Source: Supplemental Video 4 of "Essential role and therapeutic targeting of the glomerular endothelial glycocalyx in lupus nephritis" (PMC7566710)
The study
The authors use intravital multiphoton microscopy of the intact kidney in living, anaesthetised mice to examine the glomerulus in lupus nephritis, including the glycocalyx (the surface layer of endothelial cells) and circulating immune cells.

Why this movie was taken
It is part of the imaging of the glomerular endothelial glycocalyx, in an NZM.BAFFTg mouse (lupus-prone NZM.2328 background overexpressing BAFF; about half develop nephritis by 3-4 weeks of age). It was taken before any enzyme treatment; a companion movie shows the same glomerulus after hyaluronidase. Green: intravenously injected FITC-wheat germ agglutinin lectin, used to label the glycocalyx; proximal tubule cells also have green autofluorescence. Red: Alexa Fluor 594-albumin, labelling blood plasma. Circulating red blood cells are unlabelled and appear dark. Single panel. Successive frames are optical sections through one glomerulus, top to bottom, in 1.5 µm steps, so frame order is depth, not a time course. No clock or scale bar is visible in the frames supplied.

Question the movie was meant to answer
Where is the lectin label in the glomerulus, and how strong is it, at different depths?

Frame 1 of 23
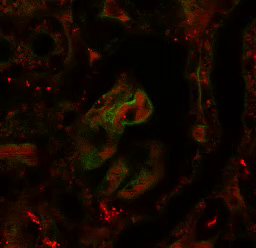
The glomerulus filters plasma through a three-layered capillary wall: fenestrated endothelium coated by glycocalyx, basement membrane, and podocytes facing Bowman's space. The glycocalyx, a mesh of proteoglycans, sialylated glycoproteins and hyaluronan, is known from other work to help hold back albumin. It can shield the endothelium from leukocytes, but its components can also anchor them (PMC10909409), for example hyaluronan binding CD44 on T cells (PMC8548465). Wheat germ agglutinin binds its sialic acid and N-acetylglucosamine residues, so this stack maps that coat through depth before any hyaluronidase is given.

This first section grazes the top of the tuft, catching only a few loops. Labelled albumin fills their lumens, and dark streaks within the plasma are unlabelled red cells, so these loops are perfused. Lectin lines the walls unevenly: it forms a crisp rim around the most sharply cut loop, but is faint or diffuse elsewhere. Some broad patches probably come from walls cut tangentially, or from mesangium, so they need not mean a thicker coat. Light microscopy also cannot fully separate endothelial lectin from label deeper in the wall.

Bowman's space around the loops stays dark, so no gross albumin leak is detectable here. Peritubular capillaries also carry plasma, some with lectin-lined edges. Bright albumin-channel puncta in the tubule epithelium may be endocytosed albumin or autofluorescent lysosomes. Nephritis cannot be judged from this section.

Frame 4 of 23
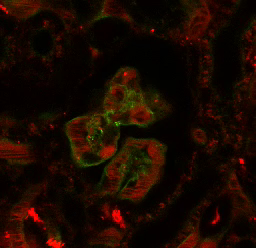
The tuft now shows its lobular design: capillaries wrap around a central core, probably mesangium, which puts a large filtering surface against Bowman's space. About 4.5 µm deeper, the few grazed loops have opened into three lobules with albumin-filled lumens. The lower lobule fades in the second section before it returns, so tissue movement probably shifts the plane a little and the depth steps are approximate. Streaks across the plasma fit red cells moving during the line scan, so flow continues here.

Lectin forms a thin, nearly continuous rim around one lobule. The diffuse patch on that lobule in the first section has resolved into this rim, supporting a tangential cut rather than a thicker coat. The neighbouring lower lobule has a fainter, patchier outer rim, with more label in its core. That could reflect real variation in the coat, wall angle or focus.

Mesh-like and punctate core label may be inward-facing endothelium, mesangial matrix or internalised lectin. Dark bodies inside the rim exclude albumin and could be resident cell bodies or leukocytes; neither is labelled. Bowman's space remains dark.

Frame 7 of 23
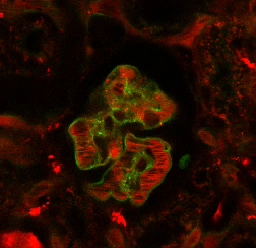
The capillaries carry a lectin-binding coat along much of the tuft's filtering surface: about 4.5 µm deeper, the lower lobule's patchy outer rim has become a thin, nearly continuous line. Surrounding tissue also brightens by about a third, probably because laser or detector settings change, but lectin at the tuft's edge rises by about 60%. Wall angle or focus therefore explains the rim's earlier faintness better than local loss of glycocalyx. Its lower edge divides into scalloped loops with lectin in the notches, and the upper lobule has widened into several loops. Dark streaks still cross the albumin-filled lumens, so red cells keep flowing.

Core lectin stays mesh-like and punctate. One lectin-ringed dark body in the lower lobule persists through several sections, so it is probably a fixed cell or a narrow, albumin-poor lumen rather than a passing blood cell.

A lectin-channel body without detectable albumin now lies apart from the tuft, near Bowman's capsule. It may be a parietal epithelial cell or a cell in the space; label or autofluorescence could explain its signal. Bowman's space otherwise remains dark, with no gross albumin leak.

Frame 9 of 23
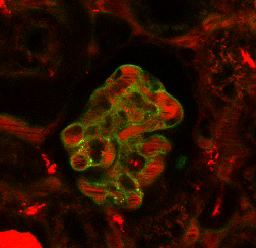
The tuft's capillaries branch and rejoin as one network: 3 µm deeper, the upper and left lobules merge across what looked like separate folds, and the long loops of the left and lower lobules divide into smaller profiles. The left lobule's two are nearly round, so their walls are cut close to perpendicular, and each carries a thin lectin rim. The coat therefore reaches around these loops, including their core-facing sides.

Bright lectin puncta gather where those loops meet the core, and again in the lower lobule. They are probably internalised or clumped lectin in endothelial or mesangial cells, so they are a poor measure of coat thickness.

The lower lobule's dark body now contains albumin-bright spots. It may be a resident cell holding endocytosed albumin, a lumen crowded with red cells around pockets of plasma, or an arrested leukocyte, because circulating inflammatory cells in these mice can also take up albumin.

The isolated body near Bowman's capsule brightens in the section between and then dims, so its middle has probably been passed and it is cell-sized in depth. Bowman's space remains dark.

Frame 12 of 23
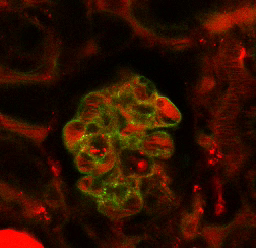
The tuft's loops keep joining at this depth. About 4.5 µm deeper, the lower of the left lobule's two round loops meets a neighbouring crescent-shaped loop, and together they curve around a dark body. One loop in the lower lobule drops out of the plane. The top loop also drops out, abruptly in the last step, so tissue movement may contribute.

Albumin-bright spots now also appear inside that left body. In the lower lobule, the spots seen earlier give way to one larger round spot nearby. Because such signal recurs there through successive sections, endocytosed albumin in a podocyte, mesangial cell or arrested leukocyte looks likelier than passing red cells with plasma between them. The larger spot could instead be a narrow capillary.

Lectin still outlines the left loop and the upper lobule's right-hand loop, so the coat remains detectable here. Its diffuse signal near the lower edge probably reflects oblique walls, and lectin puncta still cluster in the core. The isolated body near the capsule has nearly vanished, a depth consistent with one cell. Bowman's space remains largely dark.

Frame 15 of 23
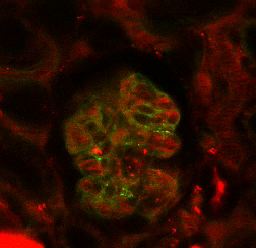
The tuft holds more filtering surface at this depth: about 4.5 µm deeper, a lower lobule beside the core opens from a faint patch into a broad, albumin-filled profile. In the upper lobule, the large right-hand loop divides into smaller lumens around lectin-bordered dark ovals, probably cell bodies or narrow, albumin-poor lumens. That lobule's top returns for a section or two before fading again, so its earlier sudden loss was probably tissue movement.

The left body's albumin-bright cluster stays in place through every section, beside a lectin spot, which fits material stored in a fixed cell better than flowing blood. The large round spot in the lower body fades within about 1.5 µm, leaving small spots in a faint haze. That argues against a capillary running deeper. This body lies at the inner end of a cleft open to Bowman's space, so a podocyte with endocytosed albumin is plausible, though an arrested leukocyte is not excluded.

Lectin puncta now line the cleft beneath the upper lobule. Outer rims, especially on the left, look fainter and more diffuse. Lectin along the tuft's edge falls by about 30%, against about 16% for the brighter plasma. Oblique walls and blur, which weaken a thin rim more than a wide lumen, could explain this without glycocalyx loss.

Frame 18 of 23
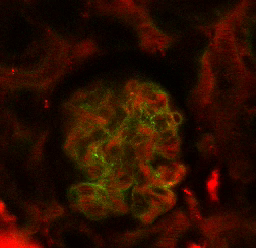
The tuft's capillary network spreads further into its upper-left part: about 4.5 µm deeper, a faint area has opened into long albumin-filled loops, and the broad lower lobule has split into two, with lectin along the seam between them. A fairly sharp lectin line along the top of the lower-left lobule shows the coat is still detectable here, and wall angle may explain some of the faintness elsewhere. The whole field, tubules and vessels included, brightens by about 15% in this last section, probably from a settings change, so lectin strength cannot be compared directly with the section above.

The left body's albumin-bright cluster shrinks and is gone by this section, while lectin puncta remain nearby. The spotted body in the cleft also gives way to albumin-filled loops. Both therefore have a limited depth, consistent with cells holding endocytosed albumin.

At the upper lobule's outer edge, a loop narrows to a lectin-rimmed ring with a dark centre. Its persistence through three sections argues against one passing red cell; it may be a narrow, albumin-poor lumen or a cell body. Bowman's space stays dark.

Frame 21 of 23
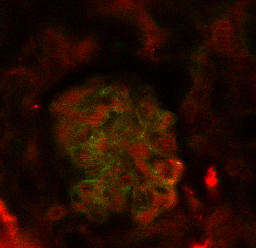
The upper lobule's outer ring is probably a capillary after all: its dark centre gives way to albumin over 4.5 µm, leaving a plasma-filled loop with a faint lectin edge. Since albumin also filled this loop above the dark part, something only a few micrometres deep was excluding plasma. It could be an adherent leukocyte, a stalled red cell or a bulging endothelial cell body; none is labelled, so this is not evidence of inflammation.

Around it the upper lobule shrinks toward its lower limit, while the upper-left loops broaden and hold more plasma. Bright lectin puncta in the core hold for one section and then weaken by about a quarter, with fewer standing out, but many remain.

Lectin still edges the top of the lower-left lobule, but most rims are fainter and blurred. Lectin along the tuft's edge falls by about 17% across these sections, while both signals fall by roughly a fifth to a quarter in the surrounding tubules and vessels. Depth-related signal loss therefore accounts for much of the change, and the weaker lectin cannot be read as glycocalyx loss. Bowman's space remains dark.

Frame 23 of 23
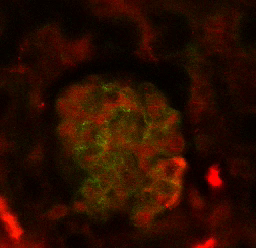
The tuft's outer capillaries wrap around its supporting cells to the end of the stack. In the last 3 µm, albumin in the lower-right loops forms a bright outer band, briefly continuous around two darker areas. The whole field brightens by nearly a fifth, probably from a settings change, but this band reaches about 1.6 times the brightest plasma elsewhere in the tuft. Fewer red cells, less overlying tissue or albumin held by cells could explain the excess. The darker areas are probably mesangial or endothelial cell bodies encircled by capillary, though red cells crowded in a lumen's centre could also exclude plasma.

The lectin line atop the lower-left lobule breaks into patches, while a line between the upper-right loops and the core sharpens for one section, then fades. Such rapid changes with depth fit walls turning through the plane better than patchy glycocalyx loss. Short lectin segments and puncta still mark the core.

Across the stack, lectin lines many capillary walls and also labels the core, with rims clearest in the shallower sections. Bowman's space stays dark, showing no gross albumin leak, but this pre-enzyme stack alone cannot show whether lupus has thinned or thickened the coat.

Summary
The glomerulus filters plasma from a branching capillary network into Bowman's space, across endothelium coated with glycocalyx. The movie is a depth series, so it shows structure and not change over time; small tissue movements make the depths approximate. Frame 1 (0 µm) grazes a few plasma-filled loops. By frame 7 (9 µm), lobules surround a core, probably mesangium, and lectin draws thin rims around the capillaries. Red-cell streaks show that the loops are perfused. By frame 12 (16.5 µm), loops have divided and joined, and two dark bodies hold albumin-channel spots. These spots end within a limited depth, which fits cells better than capillaries.

By frame 18 (25.5 µm), new loops have opened in the upper-left tuft and lower lobules, while most rims blur. At frame 23 (33 µm), albumin still fills the outer loops and short lectin segments remain in the core. Many rims that seemed patchy resolved or shifted with depth, so wall angle and signal loss explain them better than glycocalyx loss. Bowman's space stays as dark as the darkest tubule lumens, so no gross albumin leak is detectable there.

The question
The movie answers this partly. It locates the label well: lectin lines many capillary walls as thin rims, and also marks the core as a mesh and bright puncta. Frames 7 and 12 show this best. In the companion stack after hyaluronidase, lectin along the tuft's edge falls to about a third to a half, while many core puncta remain. The rims therefore depend largely on enzyme-sensitive coat, and the puncta are probably a separate, perhaps internalised, pool.

Strength is answered only relatively. The whole field brightens in steps, for example at frames 5, 7, 12, 18 and 22, so raw brightness cannot be compared across depths. Relative to plasma albumin, lectin along the tuft's edge is strongest around frames 5–8 and about 40% lower by frame 23. Blur, wall angle and stronger loss of the lectin's shorter-wavelength light could produce that fall. Light microscopy cannot fully assign each rim to endothelium. Without a healthy control, the stack cannot show whether lupus has altered the coat; a later review by the same field reports accumulation, not loss, in lupus-prone mice (PMC8548465).

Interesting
1. A large lower-left profile, from about frame 7, and an apparent tubule lumen near the lower right, clearly from about frame 13, are brighter for albumin than most tuft plasma. In the companion stack the lower-right lumen is wider and saturated throughout. Filtered albumin or free dye may be concentrated as tubules reabsorb water, so a dark Bowman's space would not exclude a small leak. Confidence is moderate that label reaches the tubule, low that it is intact albumin. Time-lapse from dye injection, a large-dextran plasma marker and a urine dye-integrity test would help.

2. Dark bodies hold albumin-channel spots around frames 9–16. The body in the cleft reappears in the companion stack in nearly the same place with brighter spots, so it is probably a resident cell accumulating albumin, although a long-arrested leukocyte is possible. Podocyte albumin uptake is known from other work (PMC8866310). Confidence is moderate to high for a fixed cell, low for type and cargo. Cell-specific reporters, CD45 staining, lysosomal labelling and imaging before albumin injection would test this.

3. A lectin-channel body lies apart from the tuft in frames 5–11, about 9 µm of depth. It keeps its place and signal after hyaluronidase, which favours a fixed cell, probably parietal epithelium, over a drifting cell, and means its signal is not enzyme-sensitive coat. Confidence is moderate. Imaging before lectin injection, followed by parietal-cell and CD45 staining, could identify it.

